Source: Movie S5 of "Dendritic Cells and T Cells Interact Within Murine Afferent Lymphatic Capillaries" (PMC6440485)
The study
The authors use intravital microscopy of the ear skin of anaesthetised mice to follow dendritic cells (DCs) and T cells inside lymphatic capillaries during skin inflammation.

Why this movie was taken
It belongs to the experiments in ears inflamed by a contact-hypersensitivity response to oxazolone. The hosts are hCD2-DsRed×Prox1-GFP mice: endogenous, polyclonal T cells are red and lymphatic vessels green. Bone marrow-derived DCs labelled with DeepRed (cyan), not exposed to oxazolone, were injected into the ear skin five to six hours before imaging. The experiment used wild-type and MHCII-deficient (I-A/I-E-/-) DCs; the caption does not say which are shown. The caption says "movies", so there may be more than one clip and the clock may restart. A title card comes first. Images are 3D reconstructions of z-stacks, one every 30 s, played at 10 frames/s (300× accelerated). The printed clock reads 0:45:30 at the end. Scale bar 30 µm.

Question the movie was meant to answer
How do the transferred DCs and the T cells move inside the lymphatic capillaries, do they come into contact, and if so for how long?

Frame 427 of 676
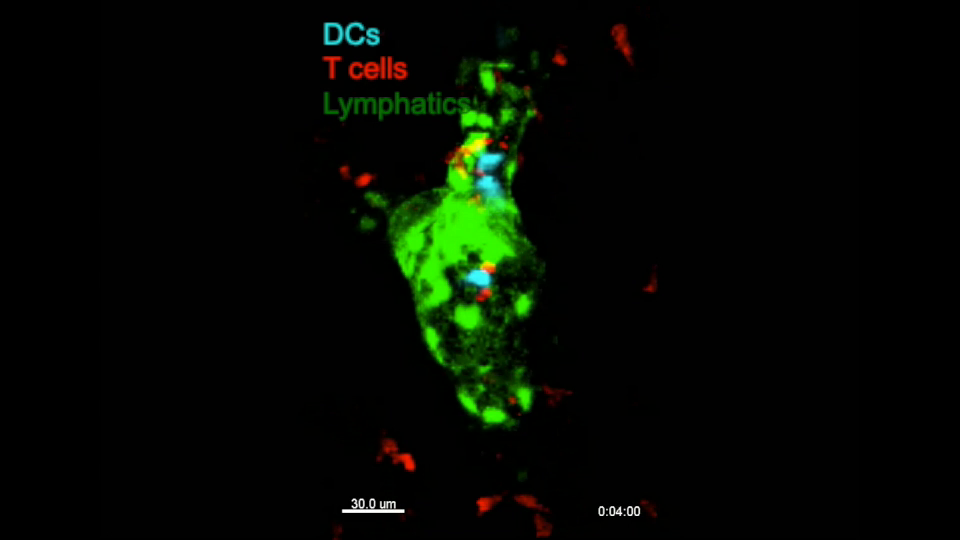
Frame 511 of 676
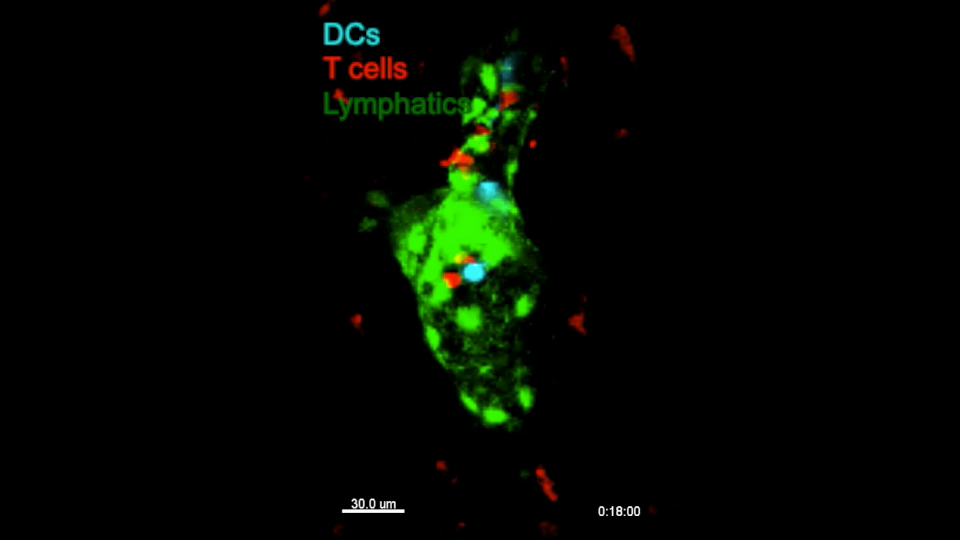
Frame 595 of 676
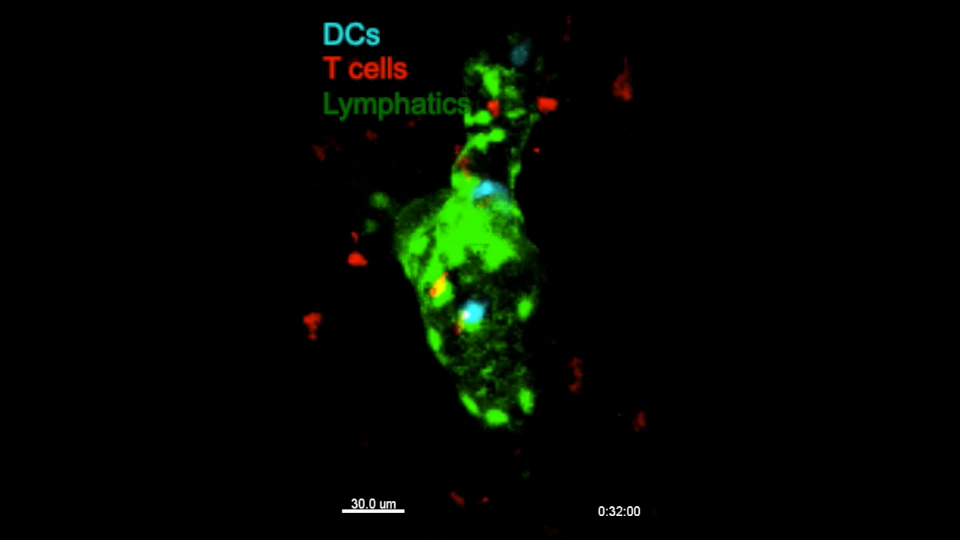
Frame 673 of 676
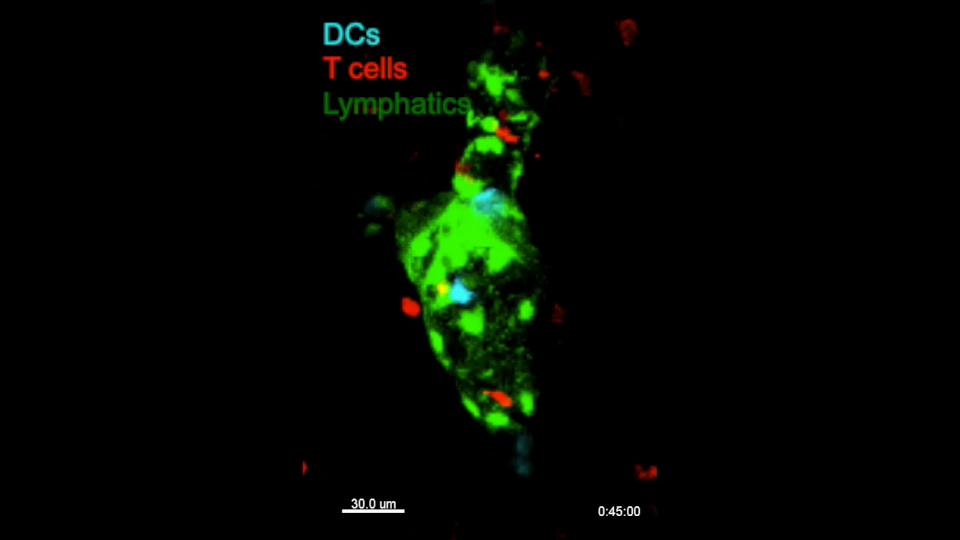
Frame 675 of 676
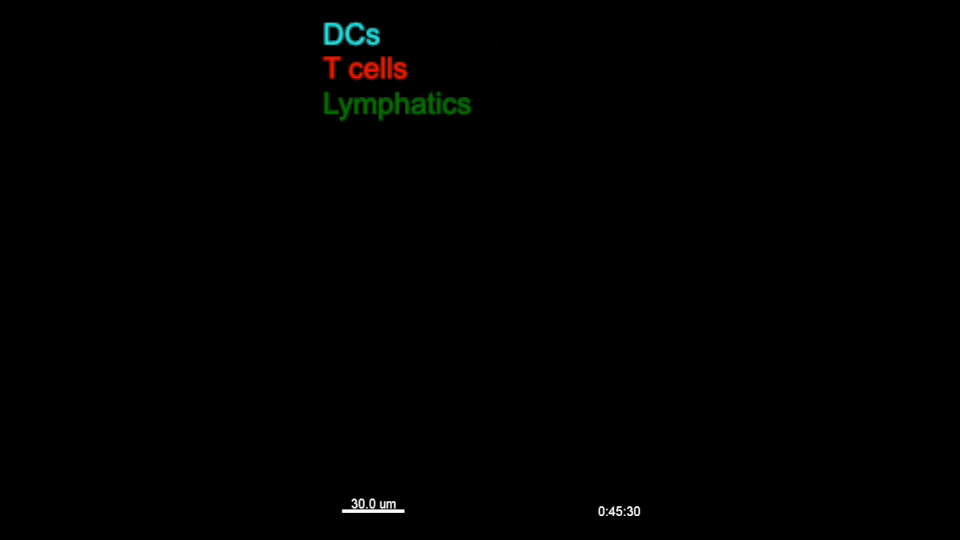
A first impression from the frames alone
One endothelial spot holds T cells repeatedly, apparently two different ones, with or without the DC. Frames: T-cell signal overlaps the same Prox1-GFP patch, at nearly the same place, at 13:30, 16:30, 32:00-32:30 and from about 36:30 to 45:00. If tracking holds, the brighter T cell makes the early visits and the dimmer one, released by the DC, the last and longest. A small dark gap in the patch lies next to this spot in late frames. Inference: the wall may have a local docking site (adhesion molecules, chemokine, a junctional pore or a surface fold) that stops T cells and makes them meet the DC again. Lingering near a DC would then be partly a property of the endothelium. Known: inflamed lymphatic endothelium raises ICAM-1. Chance, one T cell returning, or cells at another depth remain possible.

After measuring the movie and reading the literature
One T-cell stop, not a proven docking site
In one clip of a skin lymph capillary, two T cells pass the same bright wall patch several times, but no more than the places around it, and only one of them, beside a dendritic cell, really stops there, for about eight minutes.

The tests a docking site needs either came out against it or cannot be run here. Depth and adhesion molecules are out of reach in rendered projections.

What is seen: in one clip, probably two T cells move around one slow dendritic cell in a swollen lymphatic capillary. Red covers one Prox1-GFP patch on the side wall in five short visits between 13 and 32.5 min, then without a break from 37 min to the end at 45 min. The late stayer has the red content of the dimmer cell (16,100 against 15,000), the 32-min visitor that of the brighter; three merges leave identity inferred.

Are T cells at this spot more than elsewhere? Not before the last stay. It is an average place, near the 66th percentile, and others are entered more often. Confined random walks match or exceed it at 31% of sites. Bright patches hold T cells as much as their surroundings, 4.9 against 5.0%. By 36 min, 37% of 767 nearby places had five or more entries, so a stop on a revisited place needs no special wall. The peak in the full map is mostly one cell stopping once.

That arrest is genuine: steps fall from 9.1 to 2.8 pixels per 30 s. It is not clearly independent of the dendritic cell, mostly 1.5-3 µm away in projection. The dark gap is there before any visit; whether it is a fold, a thin region or a pore is untested.

Evidence the other way comes from Movie S2, filmed without transferred dendritic cells. T-cell occupancy keeps its places between first and second halves in 2 of 3 clips (p 0.005 and 0.006; third 0.06); the main clip before 36 min gives p 0.10. One patch edge is occupied in 50 of 91 time points, more than 99.6% of places (pictures). I chose that edge by eye, could not separate cells, and slow or clustered cells would give the same stability. With the arrested cell removed p is 0.047. It is a lead, not a repeat.

The source paper, the nearest work opened, already reports T cells arrested on lymphatic endothelium (Fig 1E); none of its figures maps places. Hotspots are known for crossing lymph-node sinuses, dendritic cells at lymphatic junctions and neutrophils through uneven ICAM-1. Best reading: confined searching plus one ordinary arrest, about 78%; a reused wall site, about 14%.

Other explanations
1. Local docking site or junctional gap, about 14%. For: two brightness classes use the spot; a lasting dark gap beside it; in Movie S2 clip 2, without transferred DCs, red comes four times to one Prox1 patch edge, 50 of 91 time points within 8 px, more than 99.6% of 1,206 places. Against: tests (a) and (b) above; in S2 12% of places had as many visits, the place was hand-picked, cells not told apart, depth unknown.
2. The long stay is a loose DC-T contact rather than a wall stop, about 25% for that stay (compatible with the best explanation). For: gap mostly 1.5-3 µm, DC alongside. Against: a gap usually remains.
3. T cells at another depth, over, under or outside the wall, about 15% for any visit. Untested: projection only. Continuous paths to DC contact argue for the lumen, but are projections too.
4. Transmigration under way in the long stay, about 5%. The paper gives 2-5 min for egress; here 8 min, steady red, no emergence.
5. One T cell makes all visits, about 15%; brightness argues against.
6. Display artefact or bleed-through, below 3% (low red when no cell is there).

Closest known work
PMC6440485 (source, opened) is nearest: T cells arrest on lymphatic capillary endothelium away from DCs. What is left: whether the place of arrest is reused, which my tests do not establish.
PMC5174098 (opened, passages): review reporting that T cells occasionally cross lymph-node sinus floors at 'hot spots'; differs in lymph node and in crossing rather than stopping.
PMC11294460 (opened, passages): DCs cross lymphatic endothelium preferentially at multicellular junctions through CCL21; differs in DCs and entry.
PMC9827561 (opened, passages): uneven ICAM-1 sets hotspots for neutrophil transmigration; differs in endothelium and cell.
PMC8437435 and PMC5347029: abstracts in search results only (junctional protrusions as neutrophil hotspots; neutrophils crawling in lymphatics).

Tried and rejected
Full-clip occupancy map: peaks at the spot (25 time points) but one 8-min stay makes most of it. Enrichment on bright Prox1 patches: none in the main clip; in Movie S2 on/off 1.9/1.5%, 2.5/2.9%, 5.6/4.9%, with a strict red threshold that undercounts. Split-half stability: positive in S2, borderline in the main clip, not decisive because persistent slow cells are included. Pore made by T cells: the gap precedes them. Searches for reused T-cell sites on lymphatic capillary wall found none, within open papers only.

